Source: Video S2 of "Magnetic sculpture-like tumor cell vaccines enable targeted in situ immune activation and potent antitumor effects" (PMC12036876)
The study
The authors treat cultured tumour cells briefly with concentrated (100 mM) ferric chloride, FeCl3, then wash them. They call the product sculpture-like cells (SLCs, also MASK cells) and test them as a whole-cell cancer vaccine in mice.

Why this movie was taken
To watch SLCs kept together with live RAW264.7 cells, a mouse macrophage line. It is a single panel of live imaging, a grey image that looks like phase contrast with a blue overlay on rounded, nucleus-like areas of some cells. The paper does not say what the blue dye is or which cell type carries it, nor which tumour line the SLCs came from, so which cells are SLCs and which are macrophages is not labelled. The printed clock runs from 0.0 to 48.5 hours over 194 frames, about 15 min apart (calculated from the clock); the paper's text speaks of 24 h. Scale bar 10 µm.

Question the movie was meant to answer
How do the macrophages behave towards the treated cells, and what, if anything, happens to the number and shape of the treated cells over time?

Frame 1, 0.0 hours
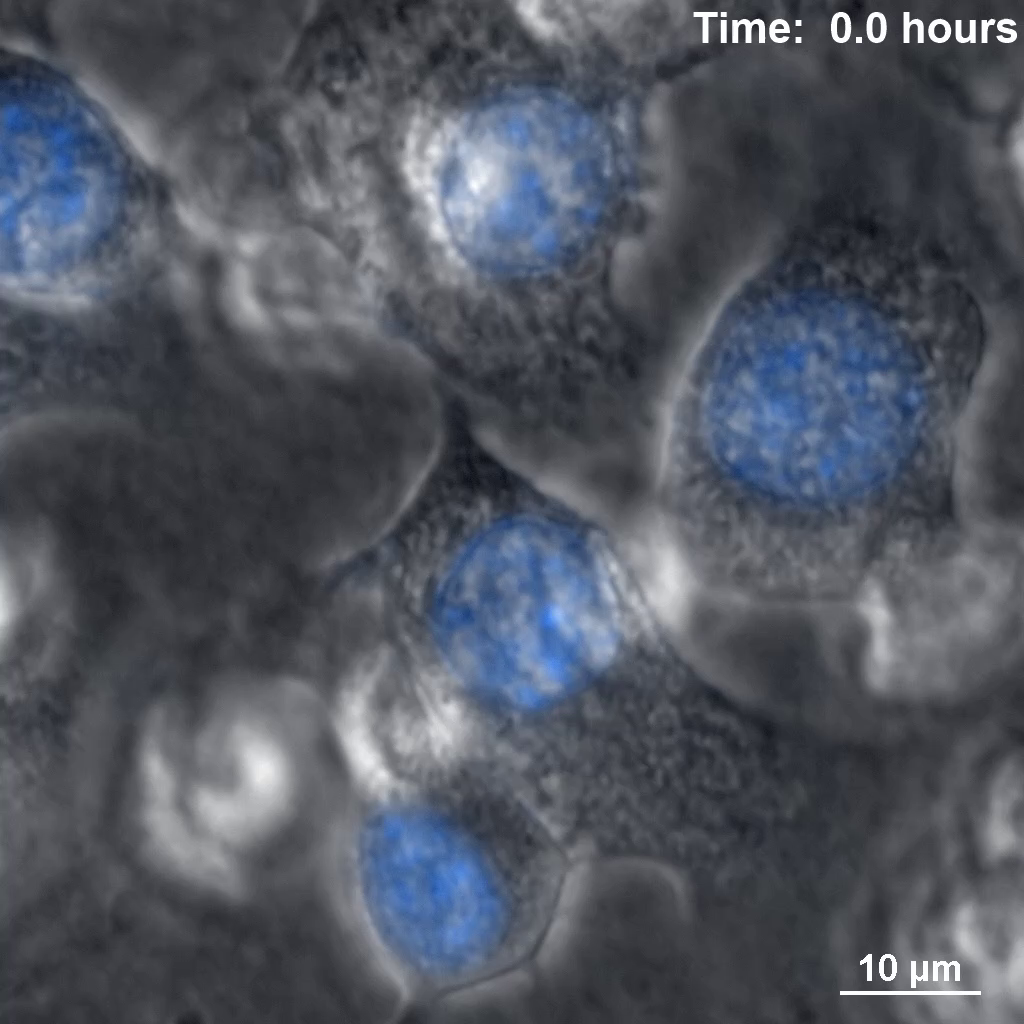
Two kinds of cell share this dish: tumour cells that were briefly exposed to concentrated FeCl3, and live RAW264.7 macrophages. Ferric iron at that strength is acidic and binds and coagulates protein, so it probably kills the tumour cells while hardening them in their spread shape. Macrophages normally probe surfaces with actin-driven ruffles, grip targets through receptors, then engulf them whole or bite pieces off and digest them in acidified phagosomes. The experiment asks whether they can dismantle a stiffened, non-living cell.

Five dye-marked nuclei, roughly 10-15 µm across, are visible, one cut by the frame edge. They are smooth-edged and mottled, without the shrunken, fragmented chromatin of late apoptosis, and most sit in broad, granular cytoplasm with distinct borders. I take these as the SLCs, because fixed cells hold this form and admit DNA dyes readily, but the labelling does not prove it. The unmarked, bright, rounded cells with curved folds, such as the one in the close-up, are probably macrophages, the folds perhaps being ruffles. One bright body already presses between two marked cells. The smooth, lobed areas could be cell margins, blebs or bare substrate. Contact is therefore plausible, but no engulfment is evident, and one frame cannot show who is moving.

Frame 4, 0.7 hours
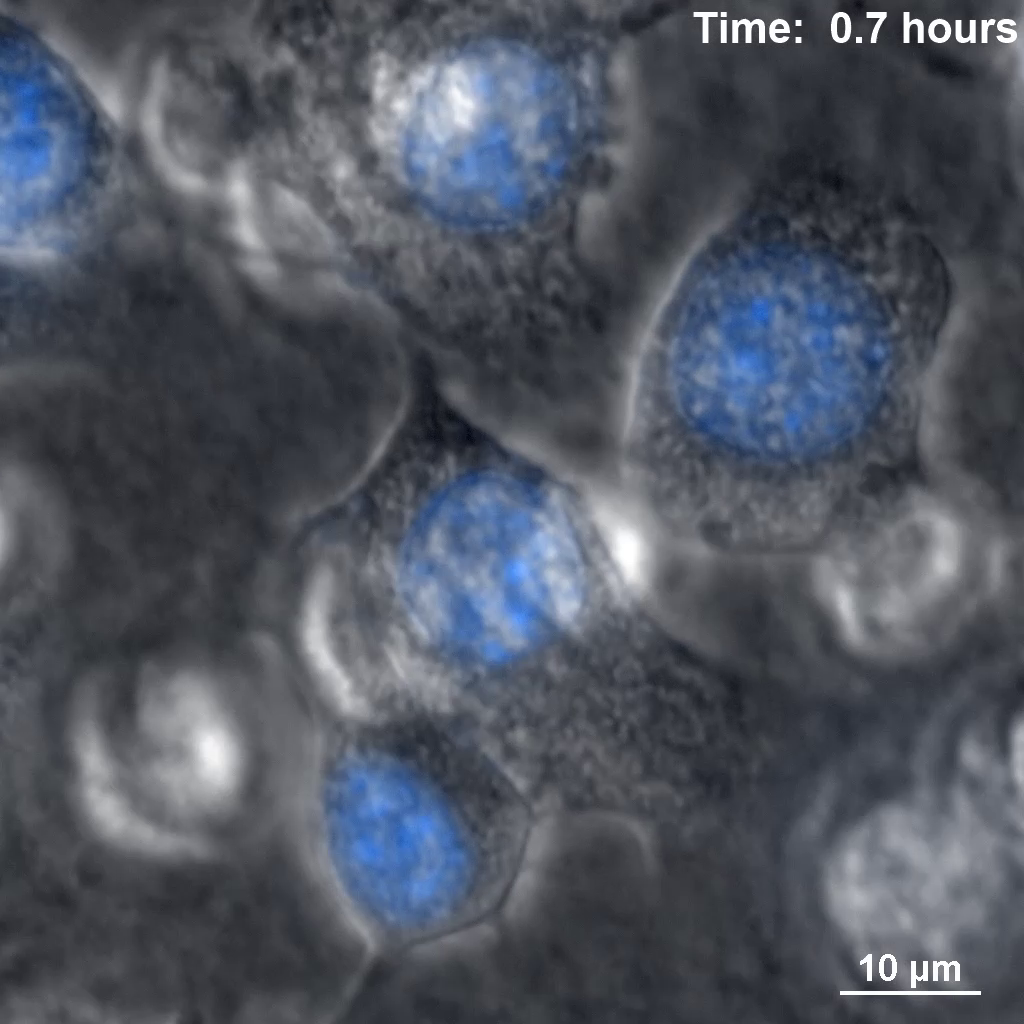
The marked and unmarked cells now separate by behaviour. The marked cells keep their outlines, corners and spacing; they shift only together, by about 4 µm, which is stage drift rather than crawling. That stillness fits tumour cells whose proteins iron has cross-linked or coagulated, and strengthens my reading of them as SLCs, although a well-spread living cell can also sit still for 45 minutes. The smooth lobed borders hold too, so ruffles or active blebs are unlikely there.

The unmarked cells remodel, as live macrophages should. The body wedged between two marked cells draws out into a crescent along the central cell's flank, and the one beside the right-hand marked cell rounds up. The bright rounded cell ends about 2-3 µm farther from its marked neighbours, while a granular cell moves in from the edge. Actin-driven probing probably underlies this. No marked cell has visibly lost material, so the macrophages are at most exploring.

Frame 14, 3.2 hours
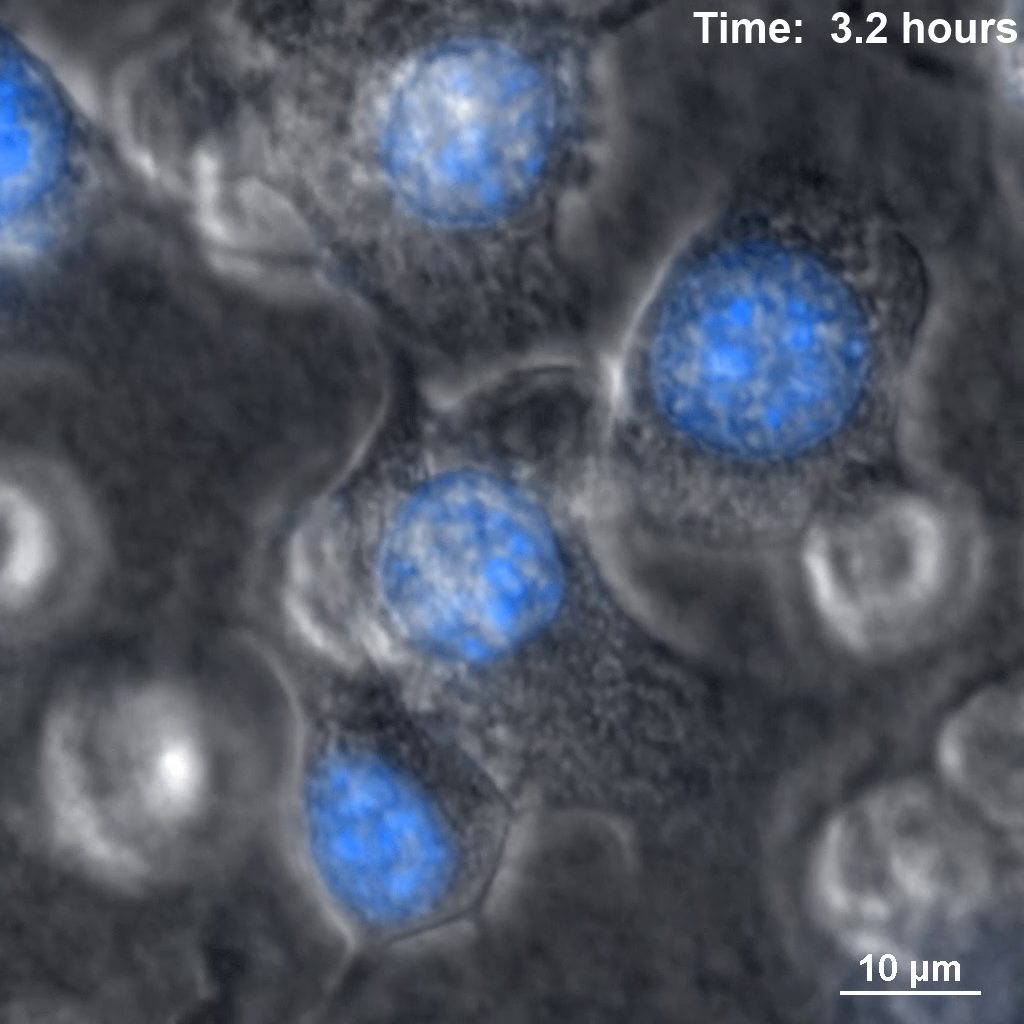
A live unmarked cell, probably a macrophage, appears to change from compact to spread in the gap between the central and right-hand marked cells. Until about 2.0 hours the gap holds a compact bright body; by 2.2-2.5 hours a small rounded lobe replaces it, and by 2.8 hours this has widened into a smooth-rimmed dome across the central cell's formerly clear, straight margin. Actin-driven spreading would fit this speed, but a fluid-filled bleb from either cell type could look similar. So my earlier reading of smooth lobes as inactive does not hold everywhere.

The bright rounded cell keeps rearranging its folds without engulfing anything, and a second granular cell arrives beside the first at the edge.

The marked nuclei keep their size and mutual spacing, shifting together by only about 1.5 µm. Their marker signal rises in all five, by roughly 40% in the right-hand nucleus. Dye still entering and binding DNA in dead, permeable cells would do this, though exposure could contribute. Contact is intimate after three hours, but dismantling has not visibly begun.

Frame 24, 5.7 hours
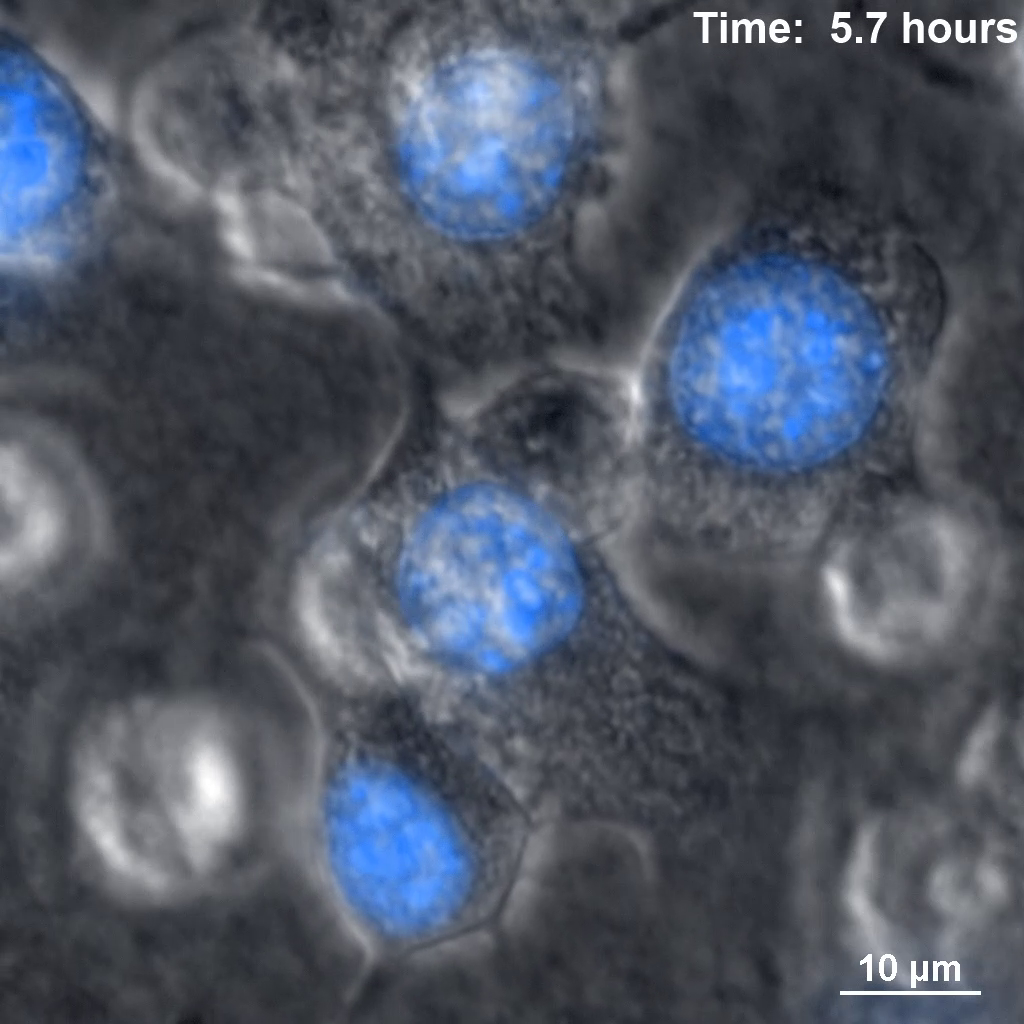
The macrophages, if the unmarked cells are correctly assigned, stay in prolonged contact with the marked cells but do not visibly engulf or bite them. The crescent-shaped body stays pressed to the central cell's flank while its internal texture shifts, and the dome between the central and right-hand cells persists with a darker, more granular interior. Ordinary blebs elsewhere retract within minutes, so this persistence favours a spread cell, although a stable fluid-filled swelling remains possible.

The bright rounded cell reshapes its folds and edges only about 1 µm closer to its marked neighbour, while the two granular cells at the edge lose their compact outlines, one becoming narrow and the other irregular and flatter. Continued actin remodelling would explain this, though focus contributes to their changed contrast.

All five marked nuclei keep their shape and arrangement, apart from a shared drift of about 1.5 µm, and their marker signal keeps climbing together, consistent with slow dye loading. The marked cells lose no obvious body material, which fits an iron-hardened target but could also reflect slow or weak phagocytic engagement.

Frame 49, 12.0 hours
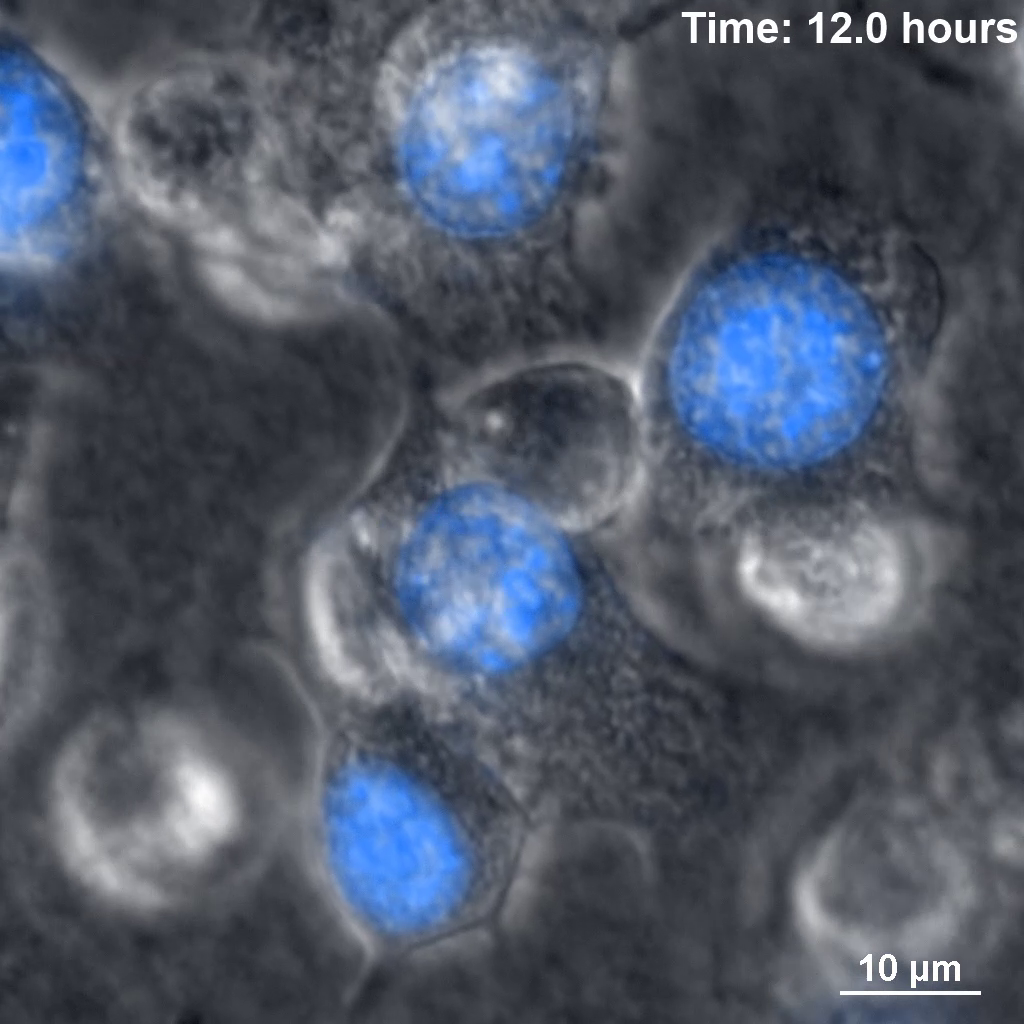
The unmarked cells, probably macrophages, go on pressing and crawling against marked cells that stay unchanged. The dome between the central and right-hand cells becomes a closed, oval body about 13 µm across, roughly the size of a RAW264.7 cell, with shifting dark texture and a bright granule by 12.0 hours. That favours a cell lodged in the gap over a simple bleb, though a vacuole remains possible.

Movement comes in bursts: the rounded cell below the right-hand marked cell barely moves until 11.0 hours, then flattens and slides about 5 µm along that cell's lower margin within an hour. Between the two uppermost marked cells, a compact body rounds up, then spreads into folds by 12.0 hours. Actin remodelling probably drives both, but neither cell visibly wraps a target.

All five marked nuclei keep their places and outlines. Their signal climbs until about 8-9 hours, then levels off, which may be saturated dye binding or simply the display reaching its limit. Twelve hours without clear erosion strengthens the case for a hardened target, though weak "eat-me" recognition would look the same.

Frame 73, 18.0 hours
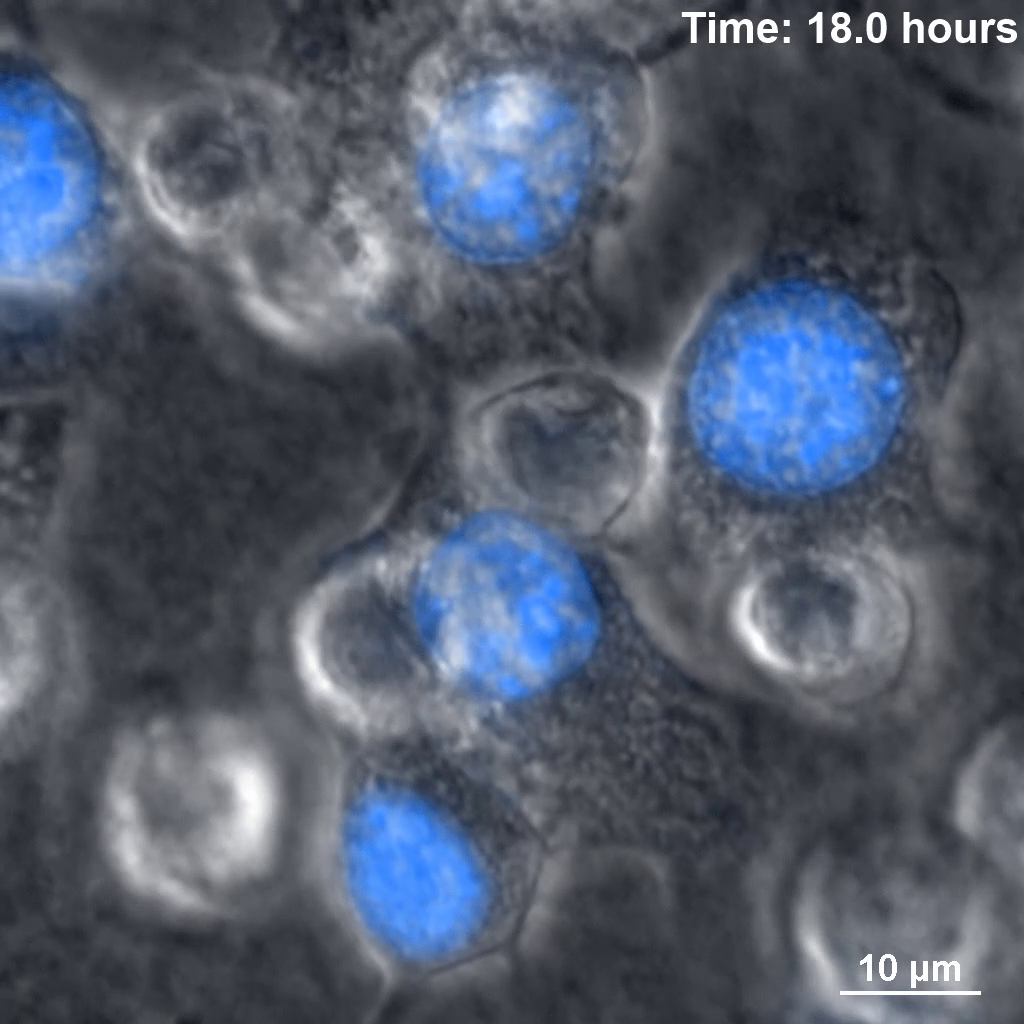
The macrophages, as I read the unmarked cells, cycle between spreading and rounding against the marked cells without taking them in. The crescent-shaped cell fills out into a dark-centred, roughly rounded body by 13.0 hours, flattens outward by about 2 µm at 16.5, then rounds again. It stays on the central cell's flank, yet the neighbouring nucleus is neither visibly dented nor displaced. That fits a stiff target, though the macrophage may simply lie over or under it.

The cell in the gap flattens into an angular shape until about 15.0 hours, then rounds up again. This reversal makes a passive vacuole less likely and probably reflects changing actomyosin tension and adhesion. The cell below the right-hand marked cell gains a faint, nucleus-sized marker tint between about 14 and 18 hours, although it was already in focus without it, so slow dye uptake into a live nucleus is plausible.

The bright rounded cell advances about 4 µm toward the lowest marked cell between 14.0 and 17.0 hours, coming within about 3 µm, then backs off about 2 µm by 18.0, which looks like probing without stable capture. All five marked nuclei keep their form and mutual spacing, so sustained contact still causes no evident dismantling.

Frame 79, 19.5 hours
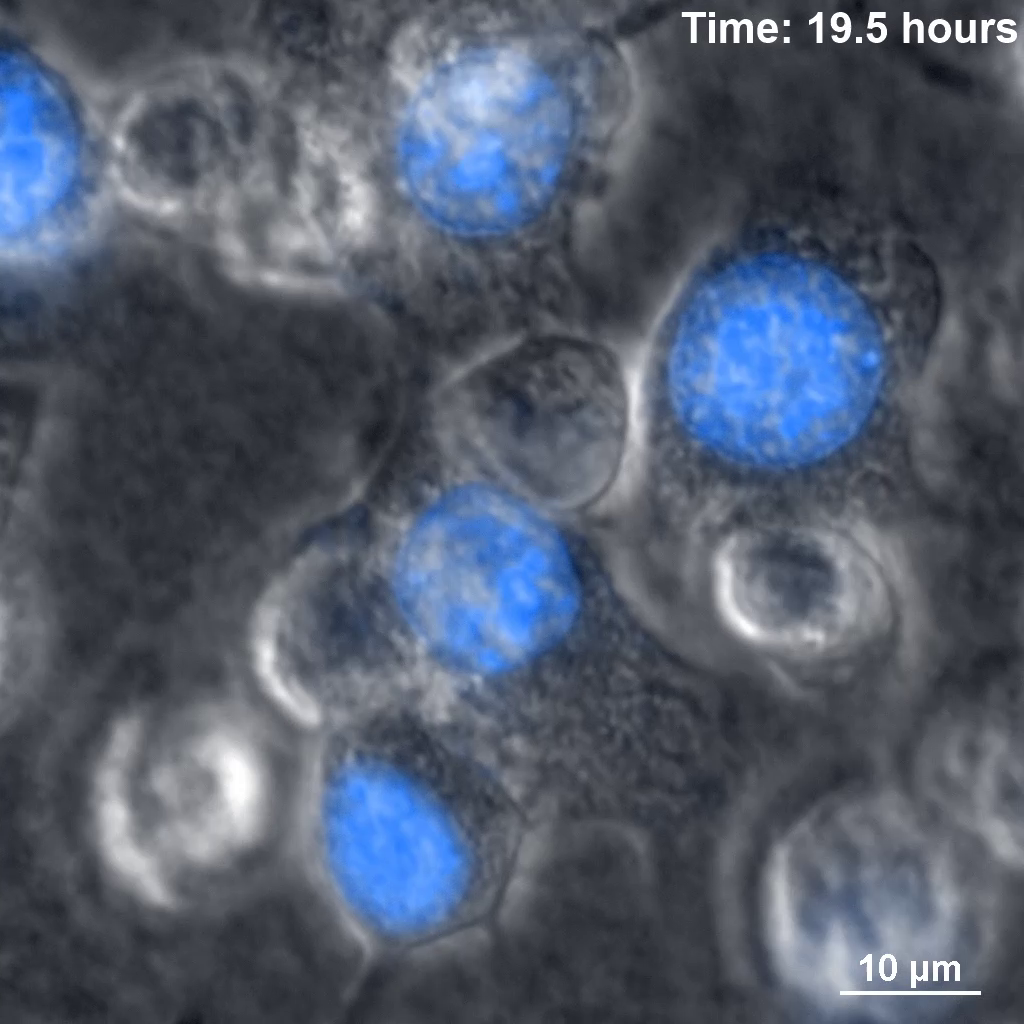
The macrophages, as I still read the unmarked cells, keep changing shape in place while the marked cells stay inert. In the gap, the rounded cell turns dimmer and more angular by about 19.0 hours, then regains a smooth, rounded outline with one corner by 19.5, still against its two marked neighbours. This repeats its earlier cycle and probably reflects shifting actomyosin tension and adhesion. Between the two uppermost marked cells, the lower body pulls in its margin by about 2 µm, while the crescent-shaped cell spreads roughly 1.5 µm away from the central nucleus.

A faint marker signal appears inside the unmarked cell near the lower right edge as that cell becomes more distinct. Weak nuclear staining, dye transfer or ingested material could each cause it; focus may simply have revealed it, so it does not prove engulfment.

All five marked nuclei share a drift of about 2.3 µm, with no visible erosion, consistent with stiff or poorly recognised targets.

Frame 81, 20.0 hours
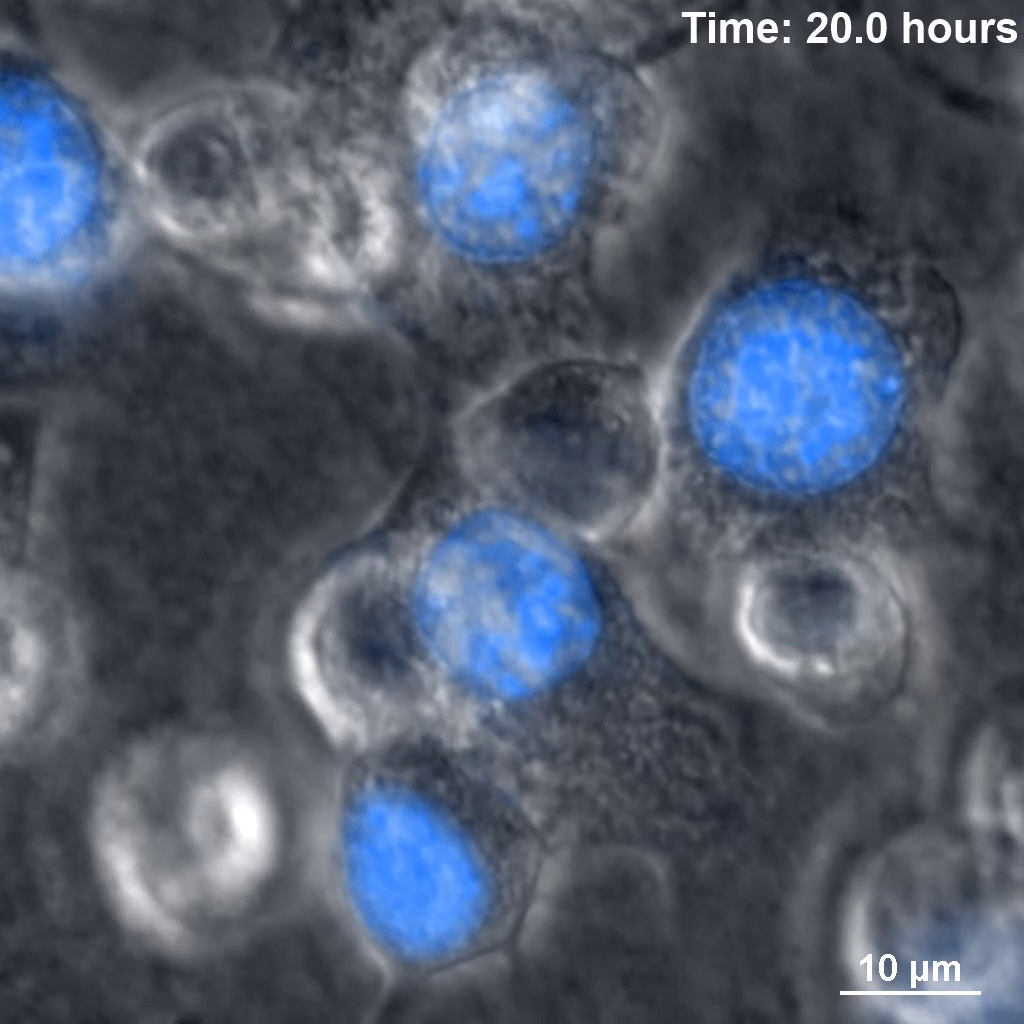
The unmarked cells, still probably macrophages, keep exploring without committing to a target. The crescent-shaped cell draws its outer edge about 1.3 µm back toward the central nucleus, undoing its earlier outward spread, so that movement looks like reversible, actomyosin-driven probing. The gap cell dims and flattens by 19.7 hours, then regains a rounded outline by 20.0 and presses slightly closer to the right-hand marked cell. The bright rounded cell re-forms its folds into a broad C and widens away from the lowest marked cell.

The faintly marked cell near the lower right edge moves fastest, shifting about 4 µm away from the group, mostly by 19.7 hours. Its marker signal travels with it and looks more concentrated, which makes background haze unlikely. Its own nucleus, taken-up dye and ingested material all remain possible.

All five marked nuclei share another 2.4 µm drift and keep their shapes, so contact still causes no visible erosion.

